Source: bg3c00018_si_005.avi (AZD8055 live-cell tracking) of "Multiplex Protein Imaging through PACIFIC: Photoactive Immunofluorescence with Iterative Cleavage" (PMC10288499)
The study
The authors develop a multiplex immunofluorescence method using photocleavable dye linkers on antibodies. They combine it with live-cell tracking of human glioblastoma U87 cells, to compare each cell's movement with its levels of EGFR-PI3K-AKT pathway proteins.

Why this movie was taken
It is one of a set of control and drug-treated recordings. Cells in a 35 mm dish received fresh medium with AZD8055 (used in the paper as an AKT inhibitor) and were filmed in an incubator for 16 h, one frame every 2 min (481 frames). Single panel, grey cell image on black; no fluorescent marker is mentioned. Coloured lines are TrackMate (Fiji) trajectories, drawn whole from the first frame; white circles appear to mark tracked cells' current positions. The meaning of the line colours is not stated. No scale bar or clock.

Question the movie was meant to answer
How do individual U87 cells move in the presence of AZD8055, and how confined or directed are their paths?

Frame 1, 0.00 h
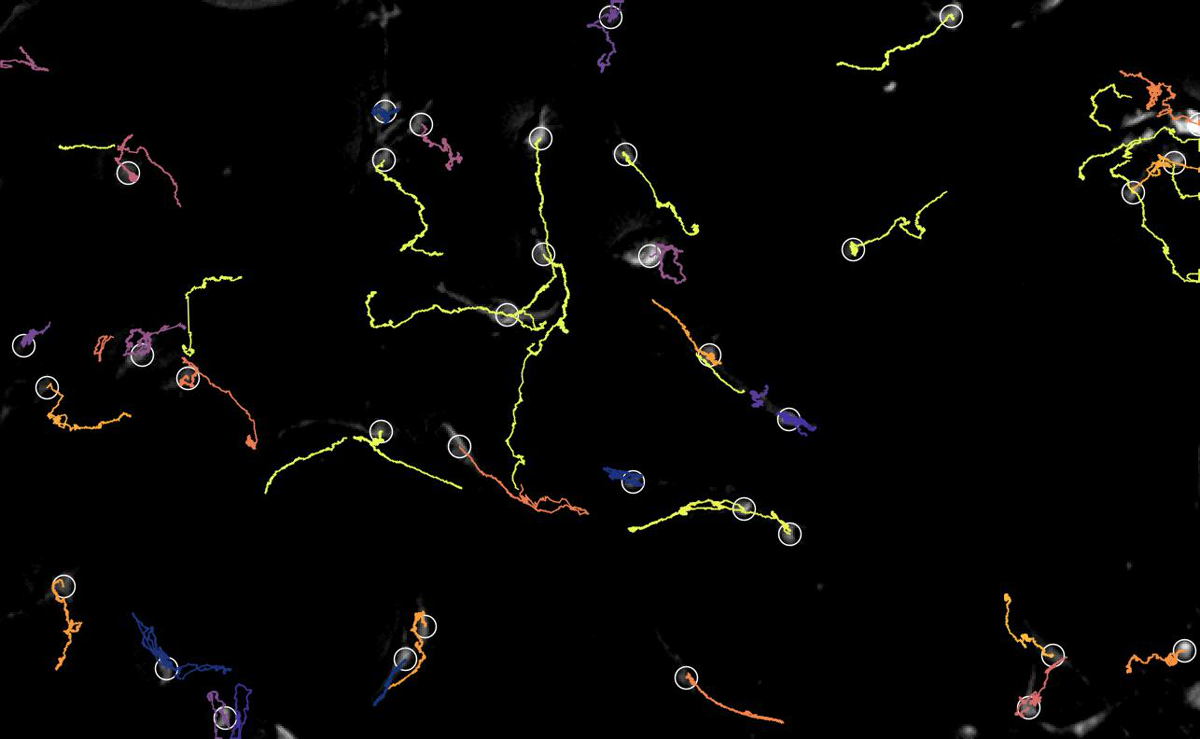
U87 glioblastoma cells crawl individually on the dish in a mesenchymal style: actin polymerisation pushes a protrusion forward, adhesions grip the substrate, and myosin contraction pulls the body and rear along. In other work, EGFR signalling through PI3K supports this cycle by activating Rac at the leading edge and AKT downstream. AZD8055 is known as an ATP-competitive mTOR kinase inhibitor; by blocking mTORC2 it reduces AKT phosphorylation at Ser473, which is presumably why the paper uses it as an AKT inhibitor. The recording asks how cells move with that input reduced.

At the start the cells are sparse, so most have open substrate around them, apart from a crowded bright group at one edge. Several are already polarised: a cell near the centre extends long, thin processes from opposite sides of its body, whereas others show only a compact body. The dim image hides most protrusions.

Because the trajectories are drawn complete, they preview the coming 16 h: some cells will travel far along fairly straight or bending paths, others will retrace short segments or stay in tight knots. Motility therefore persists in some cells and varies widely, but without the control this cannot be attributed to the drug. Tracks lacking a circle probably begin later, through division, entry or re-detection.

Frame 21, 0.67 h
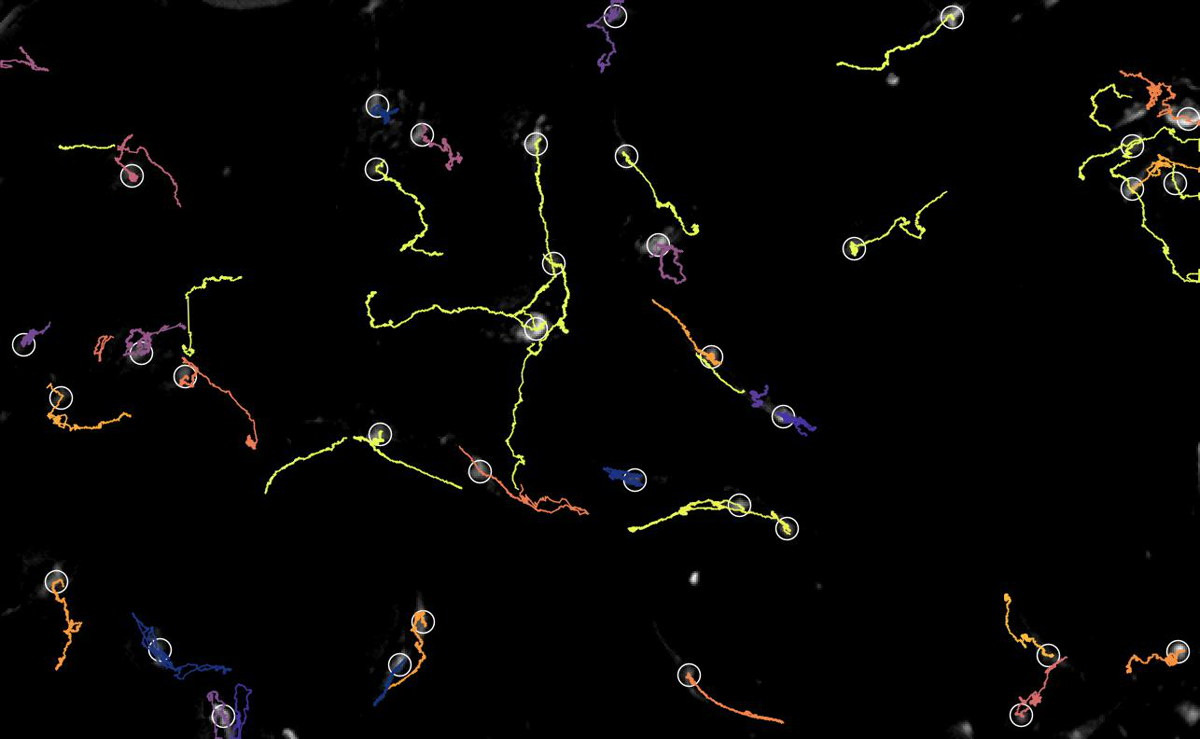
The central cell gives up its two-ended shape, probably by releasing adhesions at one end and contracting through actomyosin. Its long processes shorten within about ten minutes, and the body is drawn well over one body width toward the side where one of them lay, nearly all of it by 0.5 h. A broad, faint sheet, probably a lamella, spreads behind the moving body while the body brightens. By 0.67 h most of the sheet has gone and the cell is compact. Losing one end of a stretched cell would let the other pull it across, so this is probably a reset of polarity; rounding before mitosis is an alternative, but no daughters are visible. The nearby bright cell also loses most of its fan-shaped sheet and makes less net progress.

A cell below and to the side of the central cell advances just as far, but steadily, with a faint process trailing behind, as expected when a stable front is coupled to rear retraction. Most other cells barely move. Crawling and shape remodelling therefore persist in some cells in this recording, though the inhibitor's effect cannot be judged without the control.

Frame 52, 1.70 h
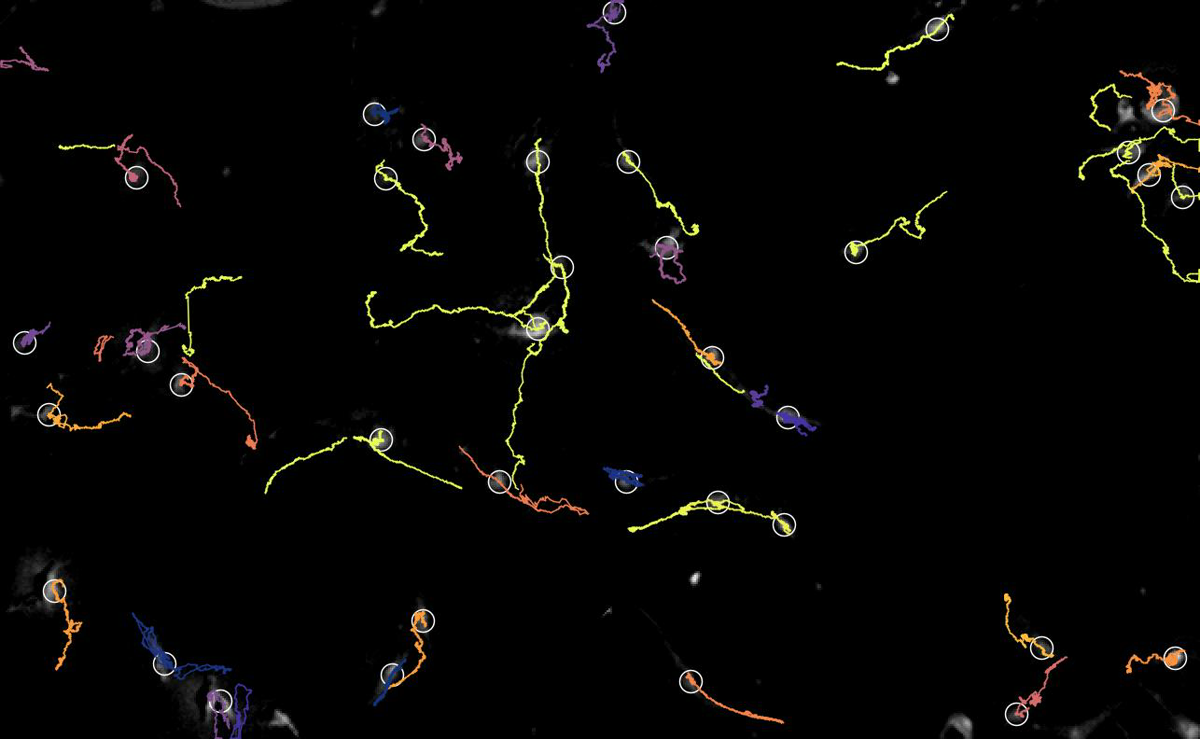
The central cell keeps extending protrusions but cannot turn them into travel. A broad, faint sheet with brighter edges spreads from one side by 1.00 h, remains diffuse at 1.20 h, then shrinks by 1.37 h. A brighter extension forms on much the same side by 1.53 h and narrows by 1.70 h, while the body hardly shifts. Probably actin polymerisation pushes the lamella out, but its adhesions do not mature enough to hold against myosin-driven retraction. This renewed spreading, with no daughters visible, makes the earlier suggestion of mitotic rounding less likely for that episode.

Other cells do couple protrusion to body movement. The trailing-process cell below keeps its heading, and the cell above the centre moves steadily toward its neighbour. In the crowded group, cells shift position and reshape, perhaps influenced by contact. Persistent and stalled cells thus coexist in the same medium, suggesting that individual polarity state matters, whatever the inhibitor contributes.

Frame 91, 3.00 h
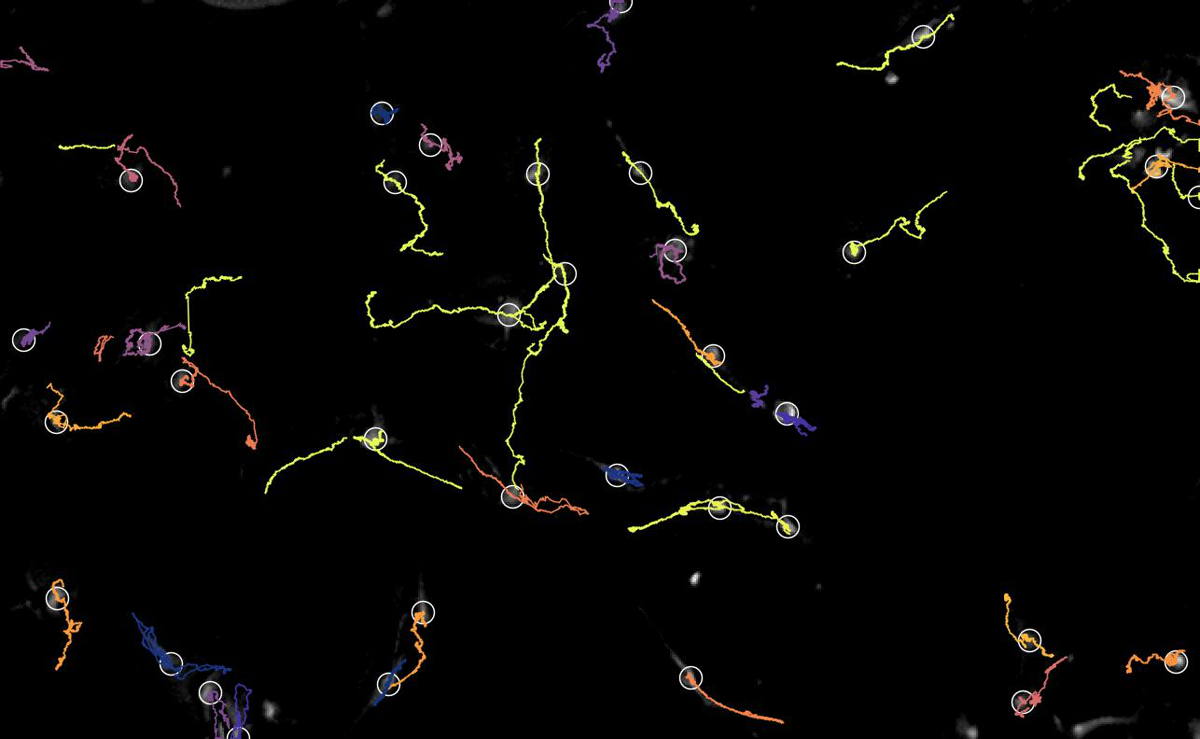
The central cell now turns protrusion into travel, so its stall was temporary. After about 1.9 h its body moves steadily along one heading, a little over one body width by 3.00 h. The direction is the reverse of its first shift, and it is back almost exactly where it started. Faint, patchy lamella appears ahead of and beside it, while the body becomes dimmer, probably because it flattens as it spreads. New adhesions may now hold well enough for myosin to pull the body forward rather than merely collapse the sheet. No daughters appear.

Protrusion alone does not predict movement. The cell farther below keeps advancing, and one above and to the side of the central cell advances as the thin process behind it breaks into beads, consistent with slow rear release. By contrast, a confined cell lower down grows a faint process but shifts only slightly, and a cell near the lower corner loses its broad fan with little displacement.

In the crowded group, one tracked position disappears as two cells come close, although a dim body is still visible there, so this reflects tracking loss rather than fusion or death.

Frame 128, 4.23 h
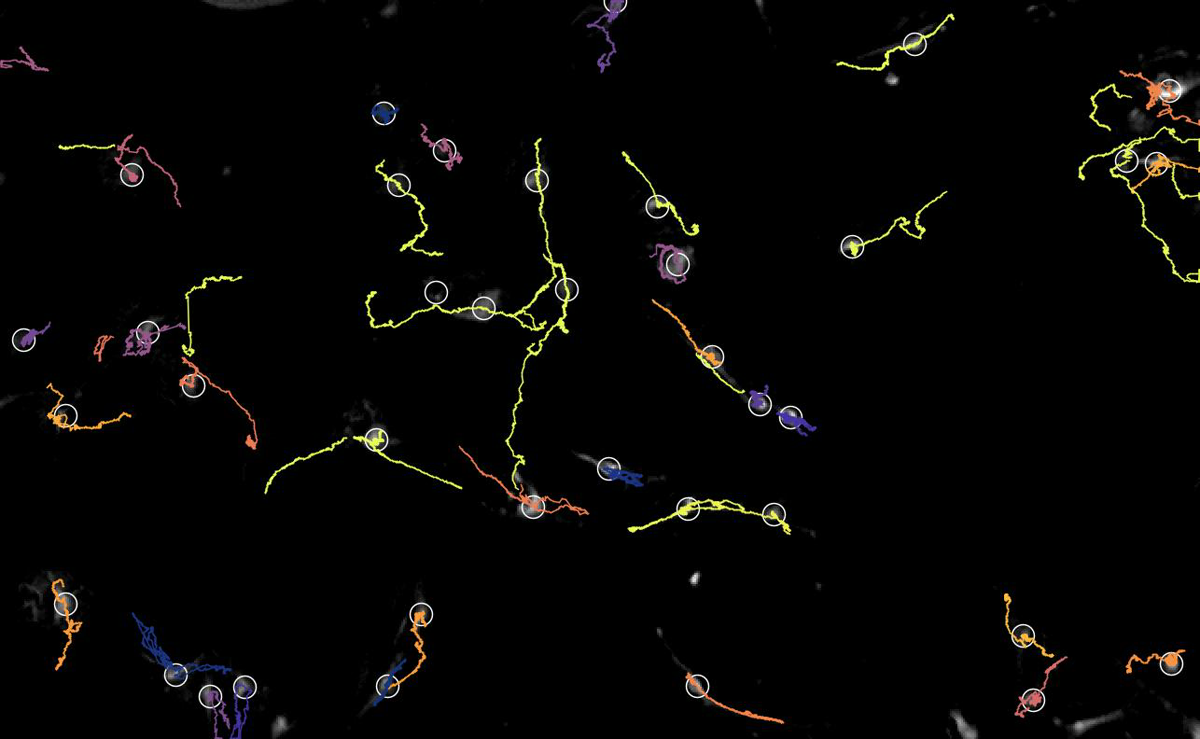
A bright cell on the far side of the central cell probably divides. It is a smooth, compact disc from about 2.9 to 3.3 h, as expected of mitotic rounding, then breaks into two lobes near 3.4 h. One lobe stretches away with a tapering arm toward a neighbour, and by 4.17 h two separate bodies are tracked, the likely daughters respreading as they part. Chromosomes are unseen, but a single rounded body giving two similar ones fits cytokinesis better than a protrusion.

The central cell still couples protrusion to travel at much the same pace: it keeps its heading and covers about one body width, with patchy lamella around it. A new tracked position ahead of it has no distinct body, so it may be a detected protrusion.

A cell above advances toward a spreading neighbour until about 3.6 h, then almost stops. Contact inhibition of locomotion could explain this, but no clear contact is visible. Lower down, two neighbours move the same way along overlapping paths. The previously confined cell strengthens its process from 3.6 h, yet its body shifts only slightly, so elongation outpaces traction.

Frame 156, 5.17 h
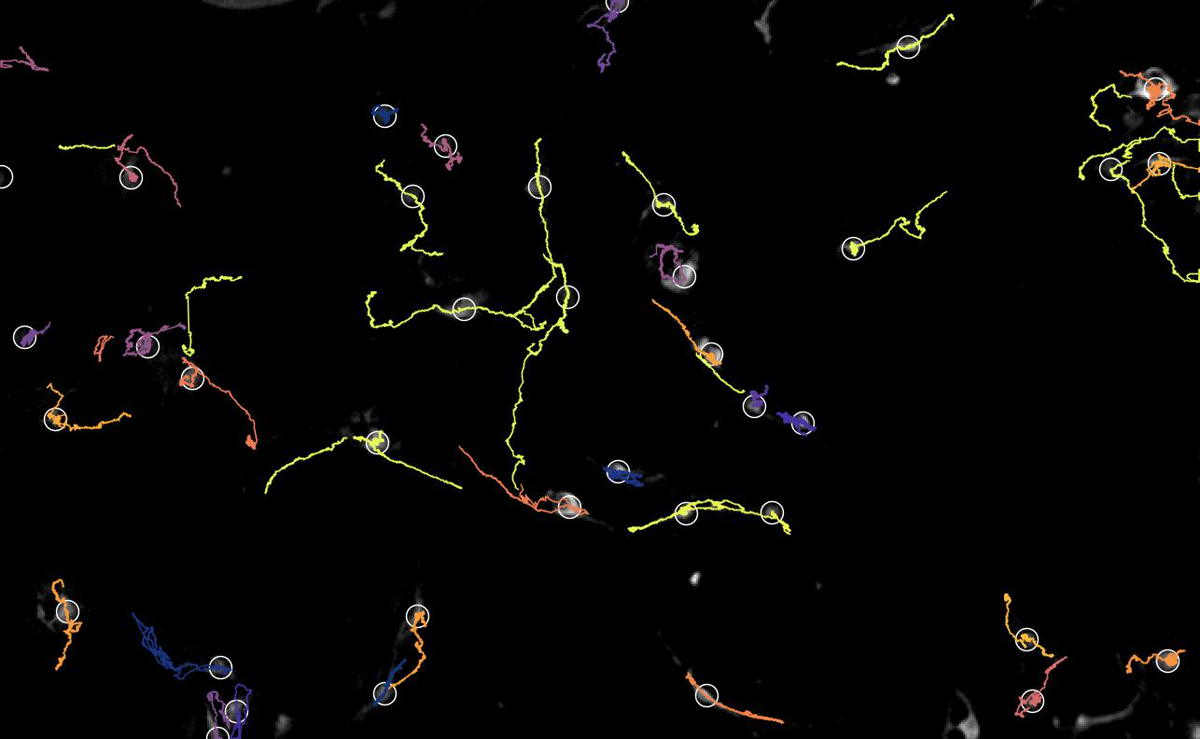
A cell below the central one resolves competing protrusions into a single front. At first it has an upward process and faint extensions to the side. The upward process withdraws by about 4.7 h, a thin process leads the other way, and the body follows by over one body width. Probably actin assembly and adhesion concentrate at the new front while myosin contracts the losing arms.

The nearby confined cell appears to reverse polarity: its long process shortens and disappears by about 4.7 h, then faint extensions appear on the opposite side. Its body shifts only slightly that way, so reversing the front helps explain its short, retraced path.

The central cell keeps its heading and its pace. The bodiless tracked position ahead of it vanishes, supporting a transient detection rather than another cell. Of the two presumed daughters across from it, one loses its arm toward a neighbour by about 4.4 h and stays nearly in place while the other edges away, so their gap widens. Fronts are still being built and replaced in this medium, without showing how AZD8055 alters their rate.

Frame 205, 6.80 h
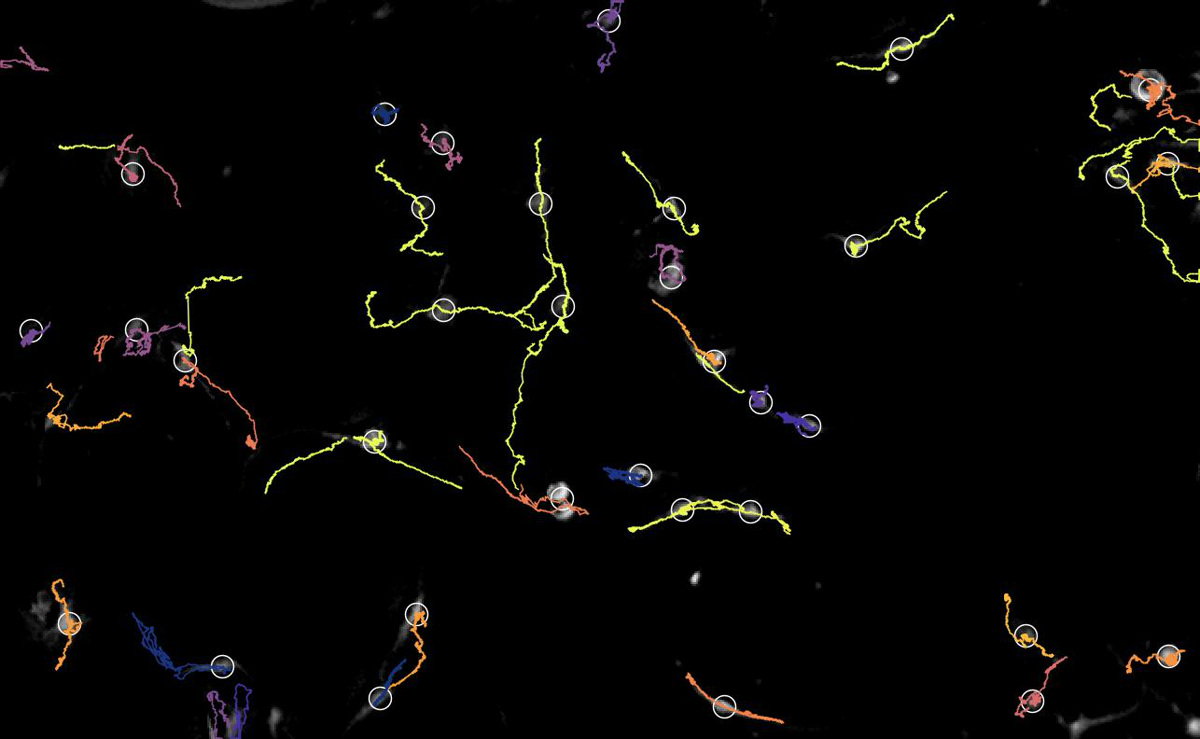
The cell below the central one, which had just settled on a front, gives that front up and probably enters mitosis. Its leading process lengthens and brightens until about 5.7 h but is gone by 5.9 h, leaving a compact, bright, rounded body. It stays rounded for some 50 minutes, then splits between 6.73 and 6.77 h into two bright lobes of similar size, as expected of anaphase and cytokinesis. In other cells, mitotic entry dismantles focal adhesions and stiffens the cortex through RhoA and myosin, halting crawling. Chromosomes are unseen, but one clean cleft fits division better than blebbing. mTOR inhibition typically slows G1, so a cell already past G1 could still divide this early in the recording.

In the crowded group, a larger cell also draws in its corners and is a smooth sphere from about 6.0 h, so it too may be in mitosis.

The confined cell nearby moves almost one body width toward its newer extensions, supporting the polarity reversal: its new front has gained traction. The central cell creeps along its heading at little more than half its earlier pace, with a thin side process.

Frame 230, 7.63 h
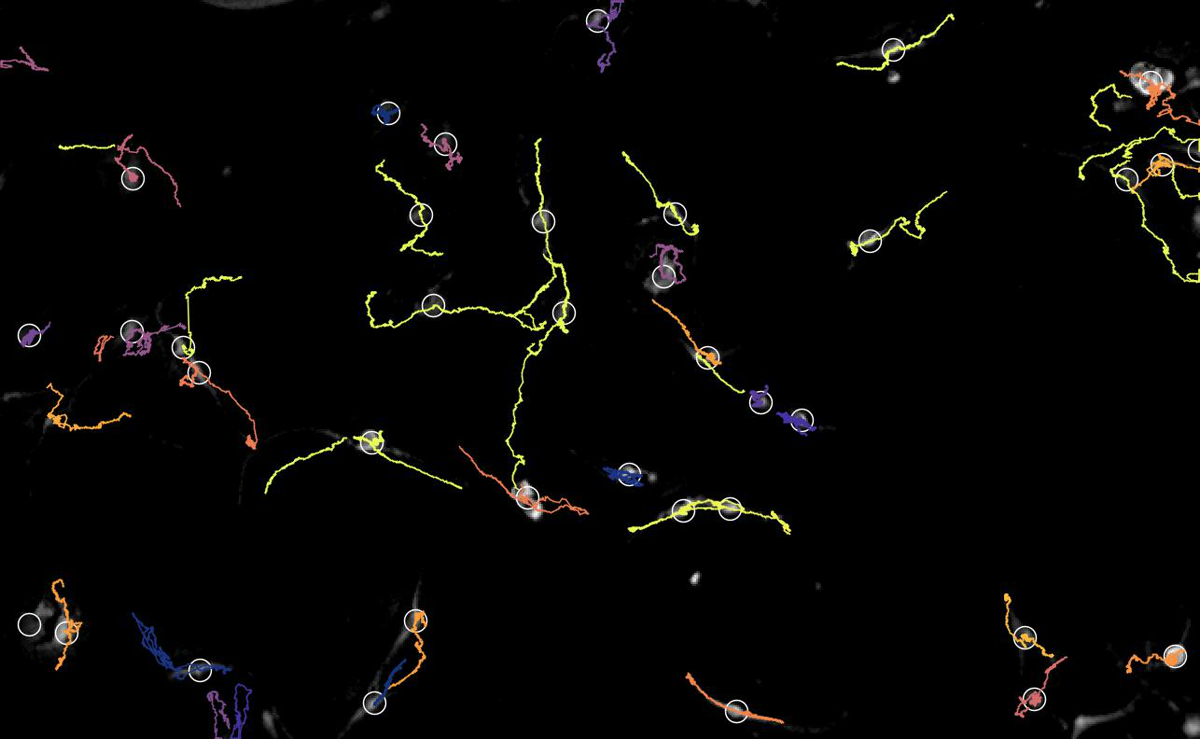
The cell that probably divided has not yet returned to the crawling, spread state. Its two lobes stay bright, similar in size and joined while they turn relative to each other and shift together by over one body width. Daughters still linked by a midbody behave this way, since adhesions have to be rebuilt before traction returns; blebs would come and go, and neither lobe does.

The sphere in the crowded group follows: intact at 7.50 h, it is cut into two lobes by 7.57 h, the same abrupt cleft after more than an hour of rounding. On the opposite side, a cell that had become bright and compact splits near 7.2 h into its tracked body and a second bright body, tracked separately from about 7.4 h. Its rounding is less clear, so division is probable rather than shown.

The confined cell reverses again: its process shrinks to a bright knob as the body retreats, probably through actomyosin retraction after adhesion loss. A cell off to the side likewise backs steadily along its old path. Such reversals show how active crawling can leave little net displacement. Meanwhile, the central cell keeps creeping on its heading.

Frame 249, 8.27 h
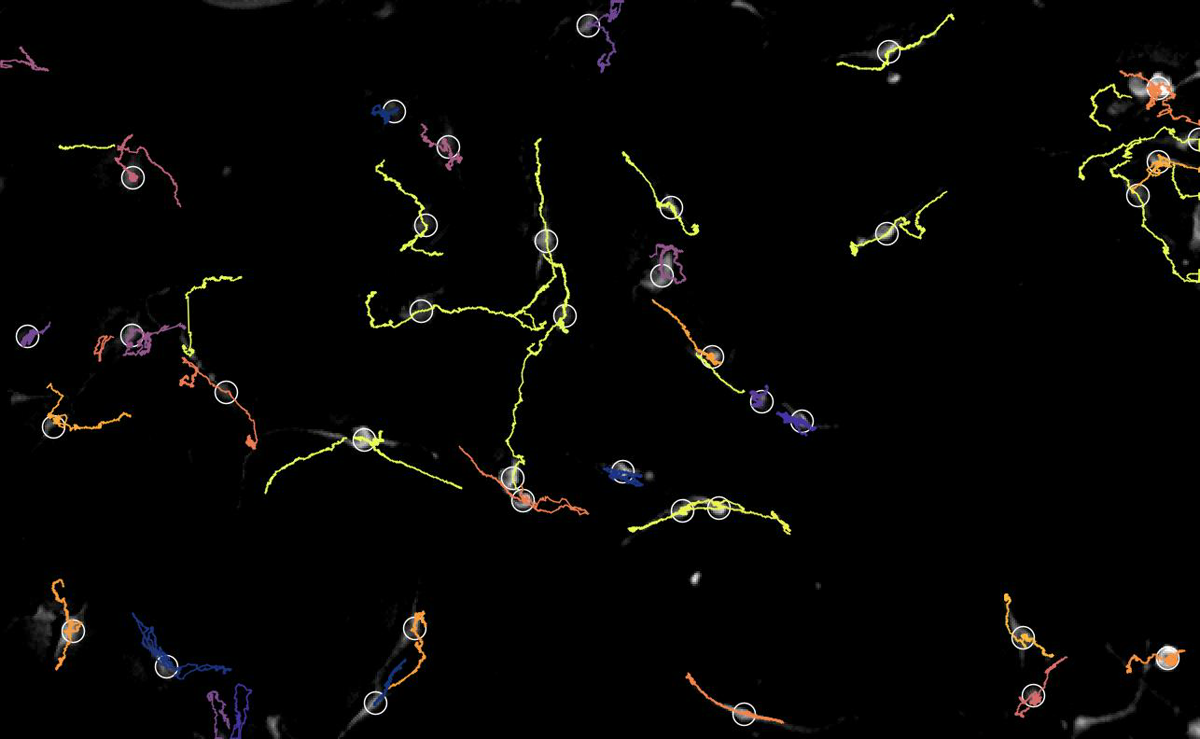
The cell suspected of dividing now resolves into two parts that begin to spread, so cytokinesis becomes the firm reading of its long lobed phase. Its two lobes stay bright and joined until about 8.1 h, are then tracked separately and dim by 8.27 h, probably as the daughters rebuild adhesions and flatten. Chromosomes and a midbody remain unseen, and the two bodies are still side by side.

In the crowded group, the cleft cell has become two distinct round bodies by about 7.8 h. One stays bright; the other dims by 8.27 h, as if it were respreading first. A cell at the opposite lower corner turns into a bright, smooth disc, which may be another mitotic rounding.

Nearer the centre, an elongated cell brightens along processes reaching from opposite sides of its body but hardly shifts, as expected if its two ends pull against each other and neither wins. One of the two bodies that parted near 7.2 h crawls away by well over a body width, and a cell lower down travels steadily along its path. Mitosis, post-mitotic recovery, stalled bipolarity and directed crawling thus coexist halfway through the recording.

